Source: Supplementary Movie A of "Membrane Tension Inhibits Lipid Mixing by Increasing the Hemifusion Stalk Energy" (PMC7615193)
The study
The authors bring a giant unilamellar vesicle (GUV) into contact with an optically trapped polystyrene bead (3.15 µm diameter) coated with a lipid bilayer, and ask how membrane tension affects lipid mixing between the two membranes. There are no living cells; all membranes are synthetic (DOPC, cholesterol and DOPS).

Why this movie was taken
Most measurements used GUVs held in a micropipette at set tension with 8.3 mM calcium. This one uses a loose GUV, not aspirated (labelled "Free GUV"), at 20 mM Ca2+. It is a single-panel confocal fluorescence view. GUVs carry 0.1% Rhodamine-PE, a lipid dye; the red signal is presumably this dye. The bead membrane is prepared with a different dye, Oregon Green DHPE, and no separate green signal is evident in the two frames seen. The exact lipid ratio for this movie is in a supplementary figure not seen here. The label says playback is x40; no clock or scale bar is visible.

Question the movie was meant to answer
What happens to the labelled lipid when a loose GUV and a membrane-coated bead are brought together at high calcium, and on what time scale?

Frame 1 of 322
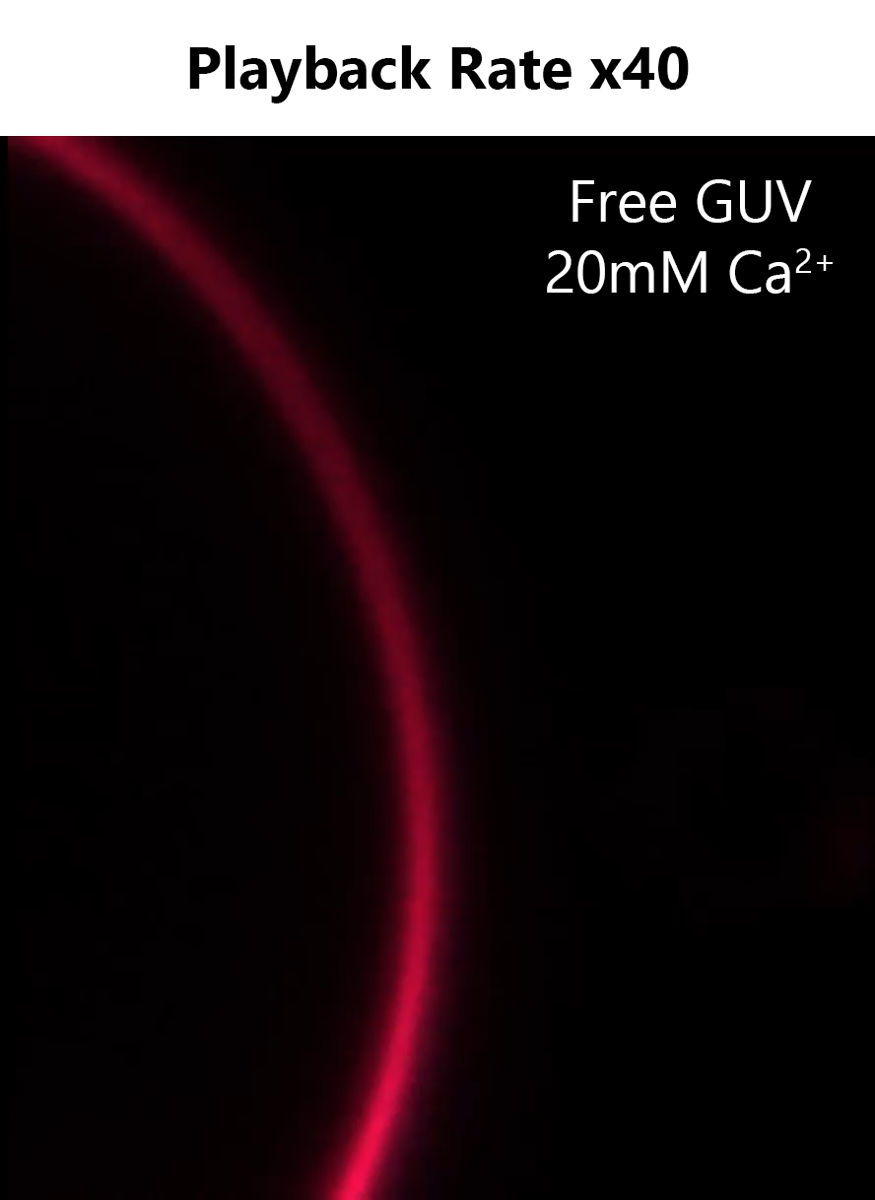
The system is a minimal two-membrane model of fusion with no proteins: a giant vesicle and a bilayer-coated polystyrene bead, both built from synthetic lipids including anionic DOPS. Negatively charged, hydrated bilayers normally repel each other. Calcium binds the phosphatidylserine headgroups, screens and bridges their charge, and removes some of the water between them, so that in other PS-containing systems membranes adhere and can then join their outer leaflets (hemifusion) or both leaflets (full fusion). Rhodamine-PE is anchored in the bilayer and should reach the bead in quantity only if the membranes become continuous, so dye on the bead would report lipid mixing, though not by itself a fusion pore. Because no pipette sets its tension, this vesicle tests whether high calcium alone suffices with a loose membrane.

For now the two membranes appear separate. Rhodamine-PE marks a smooth, continuous vesicle contour with no flattened contact zone, bud or tether, and the lumen is dark. Its uneven brightness probably reflects optics or dye orientation rather than lipid domains. Beyond a dark gap, a barely visible ring is probably the bead; its trace signal could be bleed-through or scattered light, so it gives no evidence of lipid transfer yet.

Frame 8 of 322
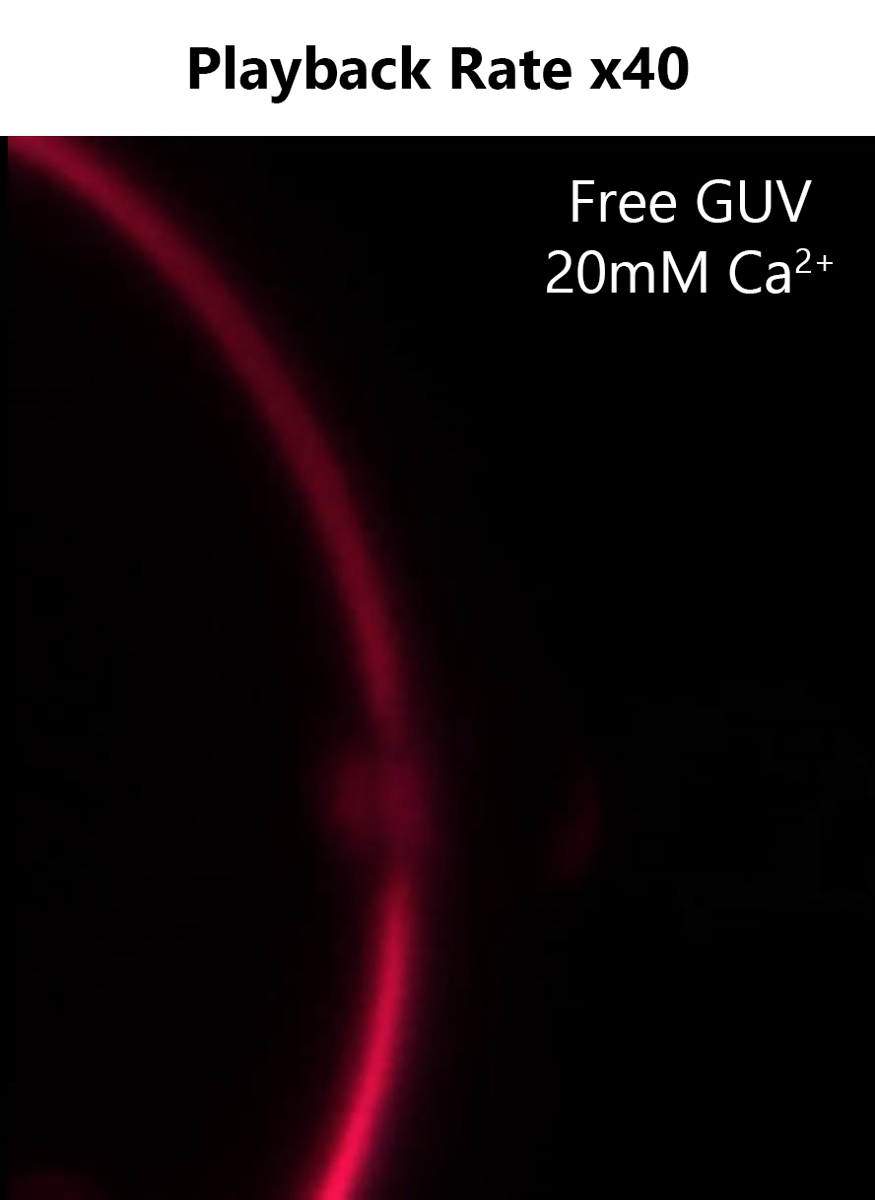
The bead has now been brought against the vesicle, so calcium can begin bridging phosphatidylserine headgroups on the two facing bilayers. The faint crescent that was on the bead's far side before contact has moved toward the vesicle by roughly a bead diameter, closing the dark gap. Where they meet, the sharp Rhodamine-PE contour gives way to a dim, blurred patch reaching into the lumen, while the membrane on either side stays continuous and smooth. The loose vesicle is probably dented or pushed back slightly, since its contour has also shifted away from the bead. The patch cannot be read as a membrane break or dye loss, because polystyrene bends light strongly and can smear the membrane image.

Lipid mixing is not yet evident. The bead's far crescent is about as faint as before and no bright Rhodamine-PE ring surrounds it. Contact alone, or adhesion without membrane continuity, explains this state.

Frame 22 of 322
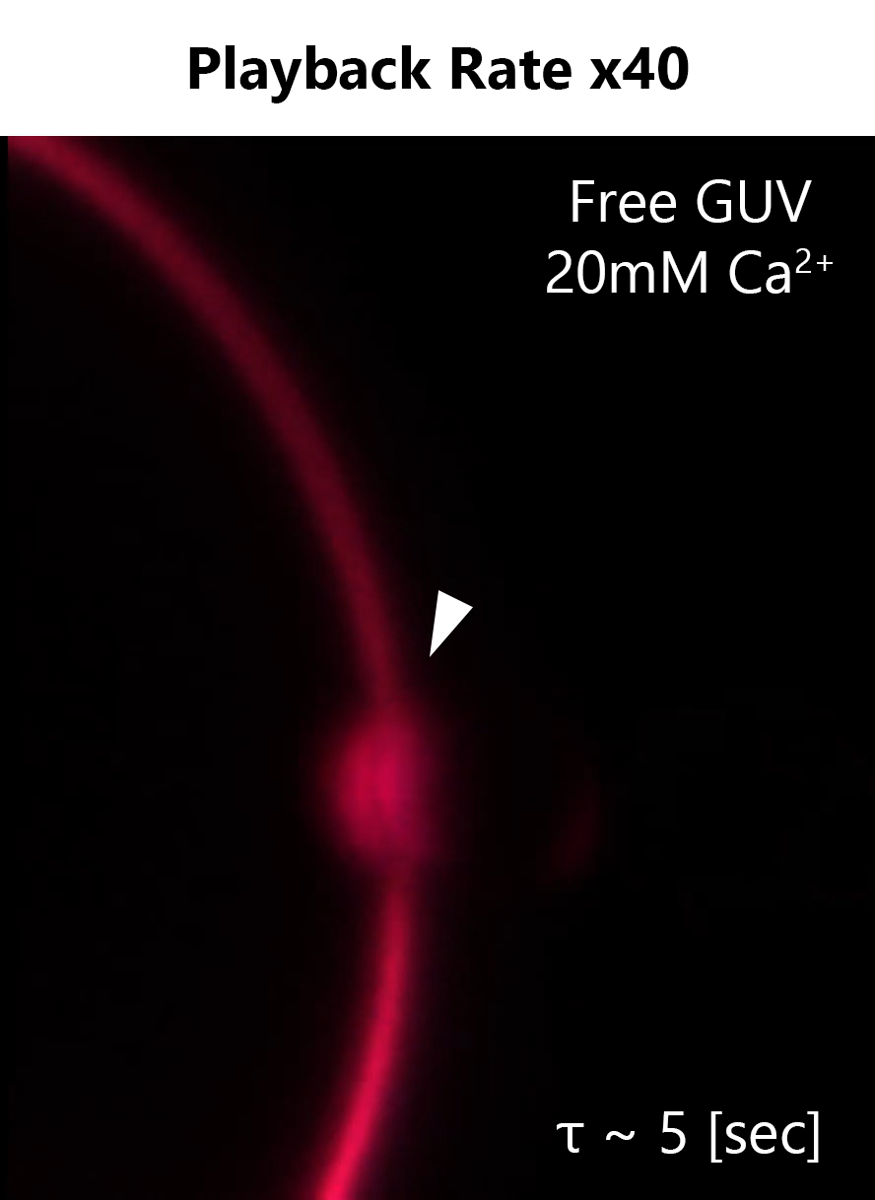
The contact between the vesicle and the bead is maturing: Rhodamine-PE signal there has roughly doubled relative to the vesicle membrane, while the membrane on either side stays smooth and keeps its brightness. The gain comes in two successive steps after first touch, one per newly captured image, so dye keeps arriving rather than appearing all at once. Calcium bridging of phosphatidylserine is probably pulling the bilayers into closer or wider adhesion, and a loose vesicle has slack membrane that could spread over the bead's near face. Early dye transfer through a hemifusion connection is the alternative. A bead shift is an unlikely cause, since its far rim has stayed in place.

The authors' arrowhead and "τ ~ 5 sec" now mark this site. In their text the measured quantity is the lipid-mixing time delay, so τ most likely means the wait between contact and the first lipid mixing here. The bead's far crescent is still as faint as before. Dye has therefore not visibly spread around the bead, and lipid continuity remains unproven.

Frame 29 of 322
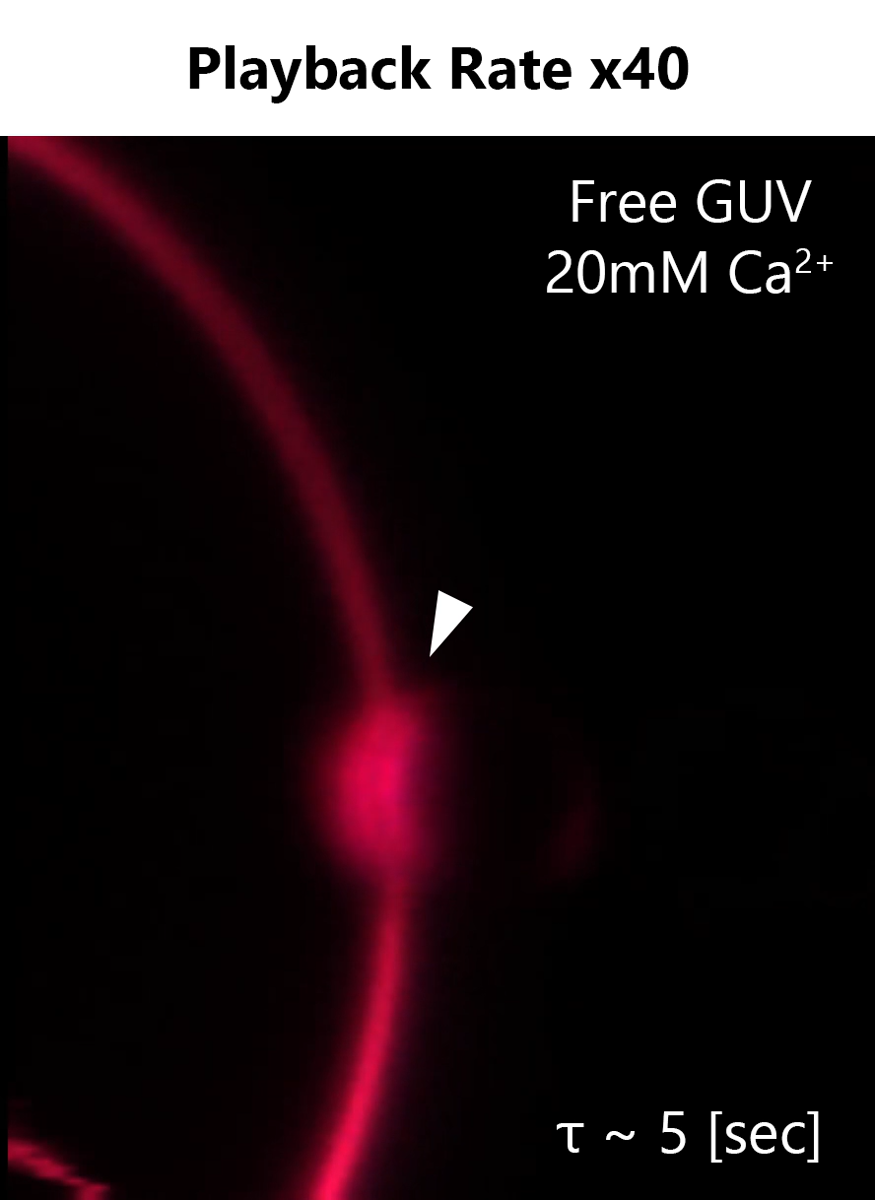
The vesicle-bead contact is still gaining labelled lipid, and Rhodamine-PE may be starting to creep onto the bead. The contact patch is brighter and broader than before, and at its upper margin, by the arrowhead, signal now curves off the vesicle contour along the bead's near edge. The far crescent has not moved, so a large bead shift is unlikely to explain this. Two processes fit: calcium-bridged adhesion drawing slack vesicle membrane around the bead, or a first hemifusion connection letting dye diffuse into the bead's bilayer. Wrapping would concentrate dye at the contact without any lipid continuity.

The far crescent has scarcely brightened and no closed ring has formed, so lipid mixing is suggested but not proven. The vesicle membrane beside the contact stays intact and shows no obvious dye loss. A separate labelled membrane has appeared within the vesicle's outline, far from the contact; its jagged edge suggests movement during scanning, probably an enclosed vesicle or membrane fragment drifting into focus.

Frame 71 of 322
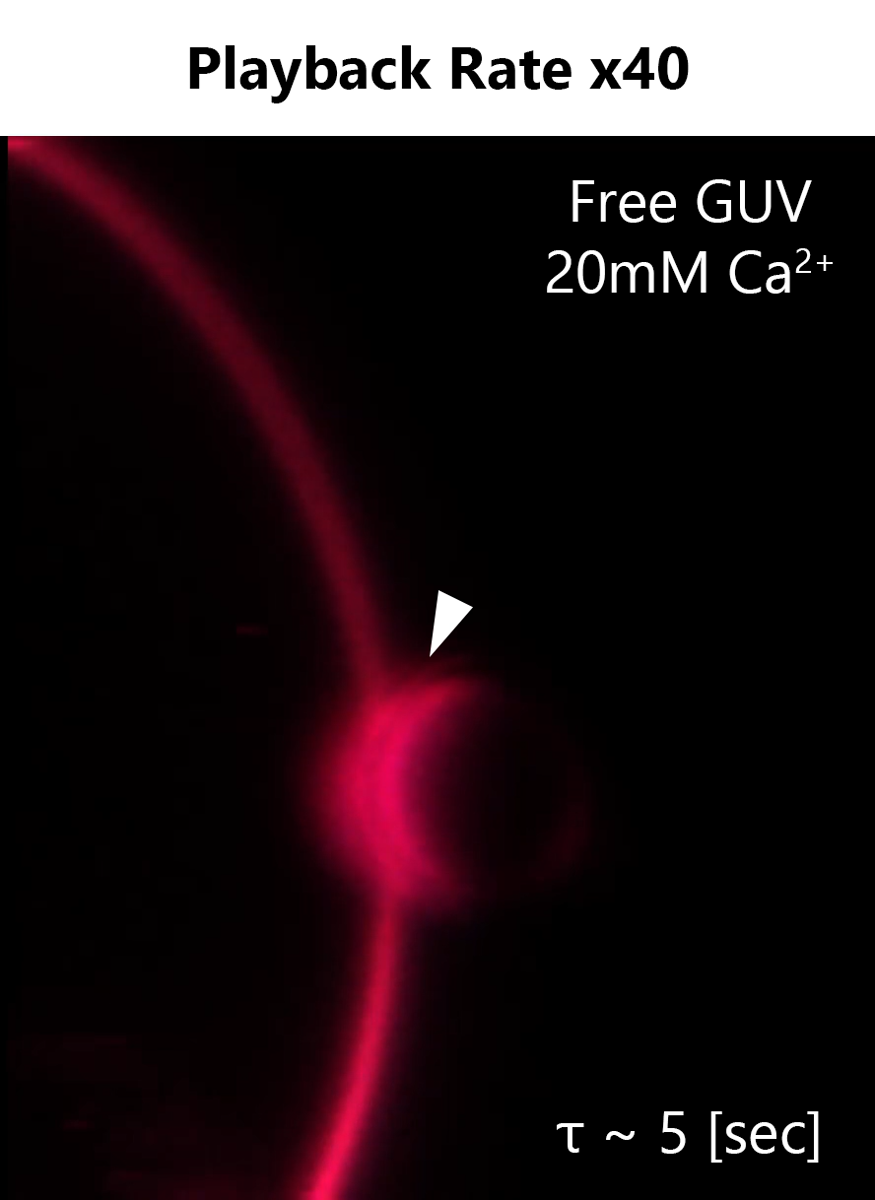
Rhodamine-PE is now spreading from the contact over the bead's own surface, so lipid mixing has become the better explanation. Two arms of dye follow the bead's curvature, the upper one ahead of the lower, while the bead's core stays dark, placing the lipid at its surface. The signal is strongest at the contact and fades gradually along each arm, as expected if dye diffuses through a calcium-induced connection into the bead's bilayer. Wrapping by slack vesicle membrane would more likely give a sharp advancing edge and shift where the vesicle contour meets the bead, but that junction has barely moved. Partial wrapping is not excluded, nor can hemifusion be told from full fusion.

The spread is gradual and the far side is still as dim as at first contact. Slow diffusion on the supported bilayer would explain both; a narrow connection could slow the supply, but lipid that moved freely once on the bead would then be evenly dim rather than graded. The vesicle stays intact with no obvious dye loss, consistent with its far larger lipid reservoir.

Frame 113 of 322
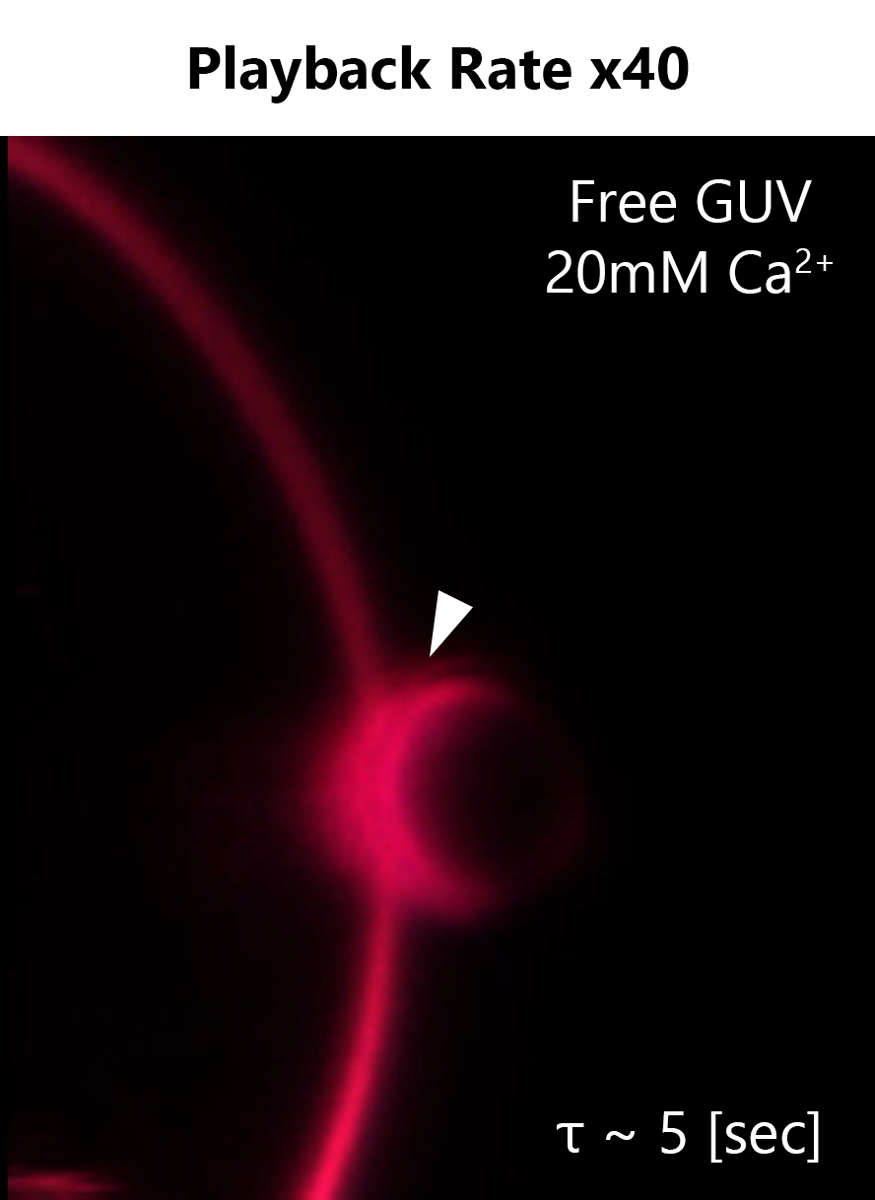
Rhodamine-PE keeps moving outward over the bead, along both arms at a similar pace. Each arm lengthens by roughly half a micrometre of bead surface, and the lower one doubles in brightness on the bead's flank, so it catches up with the upper without passing it. Two-thirds of the way from contact to far pole, the signal doubles from about 7% to 14% of that at the contact, but the far rim itself is still dim. The bead sits no deeper in the vesicle contour, so continued dye transfer into the bead's bilayer fits better than progressive engulfment, though a thin wrapping membrane is not excluded.

The advance is slow. If the movie plays at an ordinary video rate, this interval lasts tens of seconds or more, whereas lipid in a freely fluid bilayer would typically cross a 3 µm bead within several seconds. Drag from the polystyrene, defects or bound calcium probably slow lipid on the bead itself. The τ of about 5 s therefore more likely describes the delay before mixing than the filling time.

The labelled body inside the vesicle presses briefly against the inner face of the membrane below the bead, then leaves without a lasting patch. The faint lumen glow beside the contact varies from image to image while the contact stays steady, so labelled material drifting out of focus is likelier than bead scatter alone; neither indicates a pore.

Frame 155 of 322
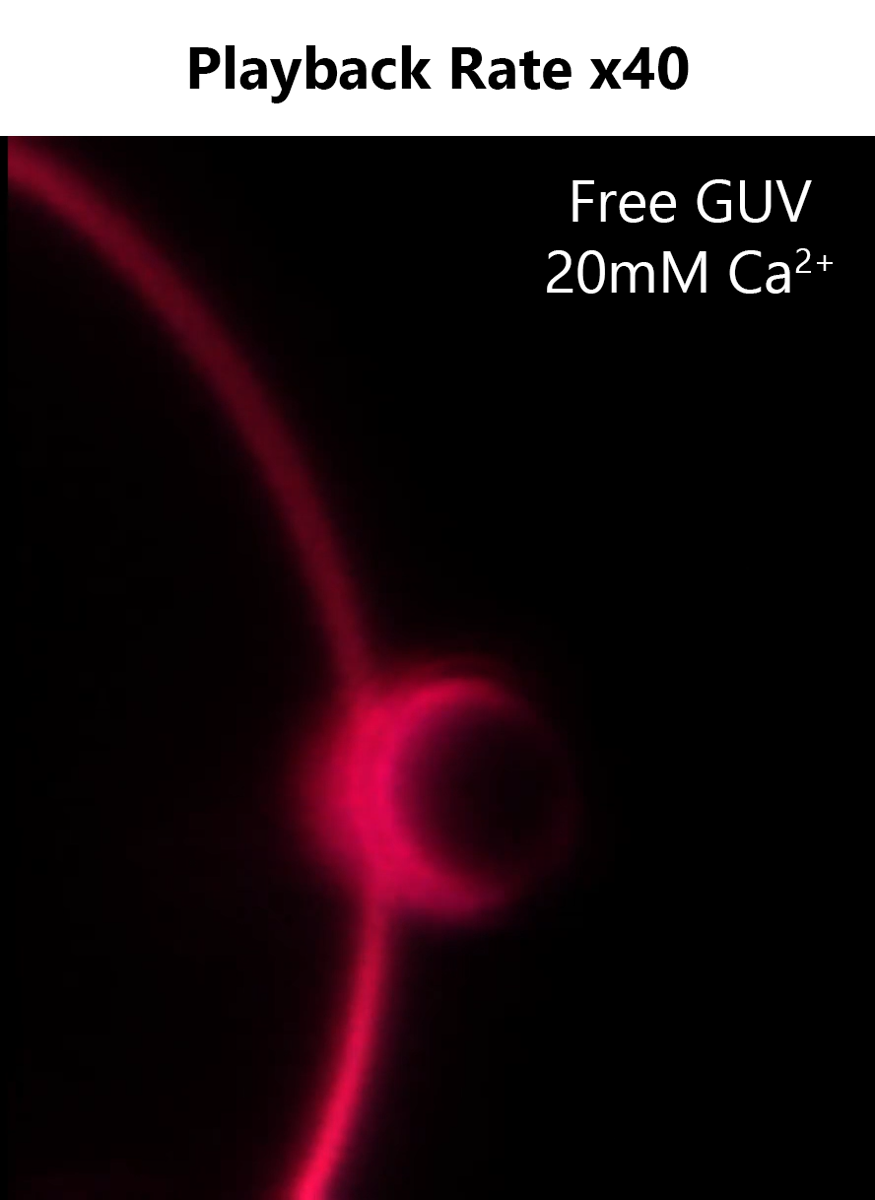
The labelled lipid is still spreading over the bead, as fast as or faster than before in the bead's outer half. Two-thirds of the way from contact to far pole, Rhodamine-PE rises from about 14% to nearly 25% of the signal at the contact, and both arms lengthen by a further quarter to third of a micrometre. The far pole has barely changed. The contact has gained nothing relative to the vesicle membrane, so dye is moving outward along the bead rather than simply brightening everywhere. The vesicle contour near the bead has drawn back and the bead has followed, so the two membranes remain attached, and the contour beside them is intact and similarly bright.

This supports dye diffusion in the bead's bilayer. Progressive wrapping should sink the bead into the vesicle, yet it protrudes at least as far as before. At x40 the interval probably spans close to a minute at ordinary video rate, long enough for lipid in a fluid bilayer to even out around a 3 µm bead. Lipid on the bead therefore seems to move unusually slowly, perhaps because of calcium-bound phosphatidylserine or defects on the polystyrene, while bead refraction may exaggerate the gradient. A thin adhered wrapping layer is not excluded, and hemifusion cannot be told from full fusion.

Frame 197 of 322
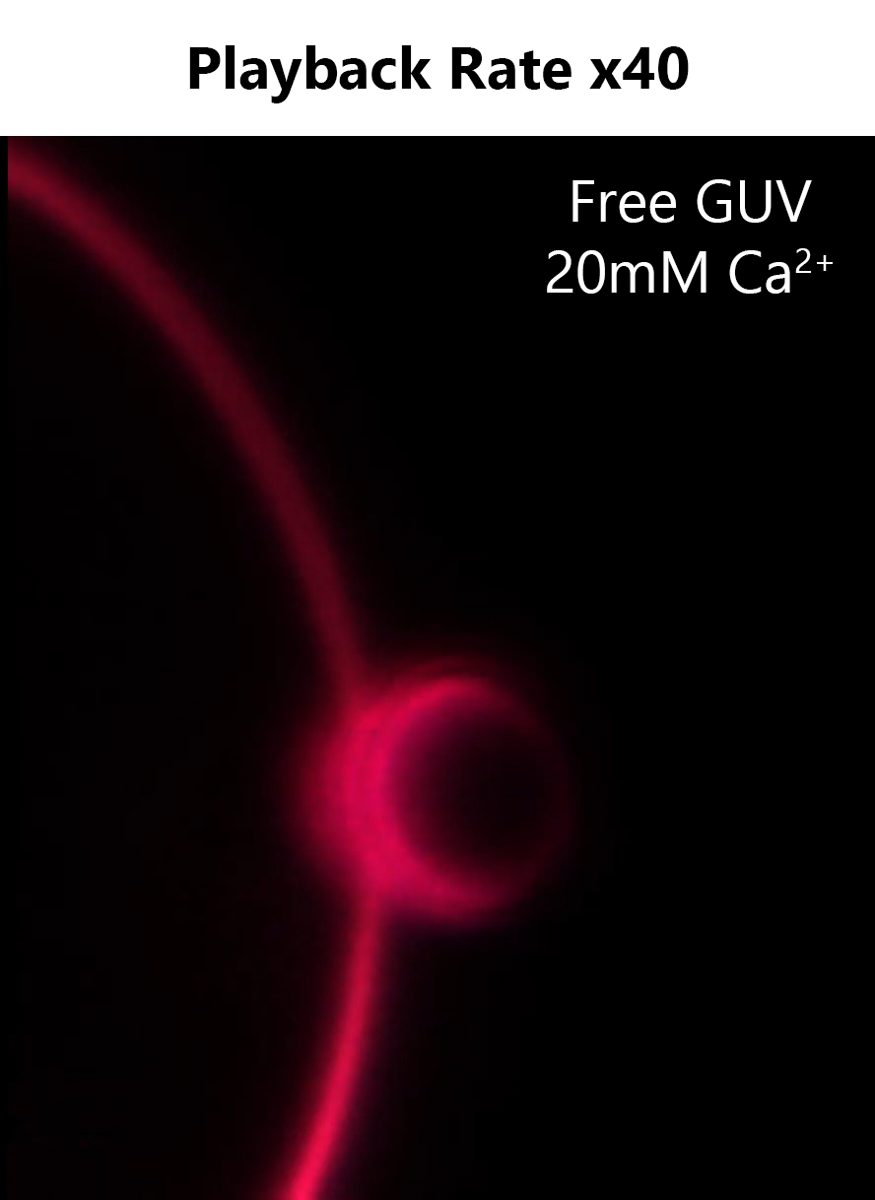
The membranes remain joined and labelled lipid keeps spreading, more slowly than in the previous interval. Two-thirds of the way from contact to far pole, Rhodamine-PE rises from about 25% to a little over 30% of the contact signal. The lower arm gains most and now reaches almost as far as the upper, and the far rim begins to brighten for the first time. The crescent is edging toward a closed ring while the contact stays brightest and gains nothing.

Filling ahead of the arms, without a sharp front and without the bead sinking into the vesicle contour, favours hindered diffusion in the bead's bilayer over wrapping. A slight bead or focus shift could add to so small a change, but would be unlikely to continue the earlier trend so smoothly. Rhodamine-PE is moving far more slowly than in a free fluid bilayer, probably because of support drag, defects or calcium-bound phosphatidylserine.

The vesicle has neither burst nor visibly engulfed the bead, and its lumen stays dark away from the contact apart from a labelled body passing through. That fits a stable hemifused-like state, but a lipid dye cannot rule out a fusion pore.

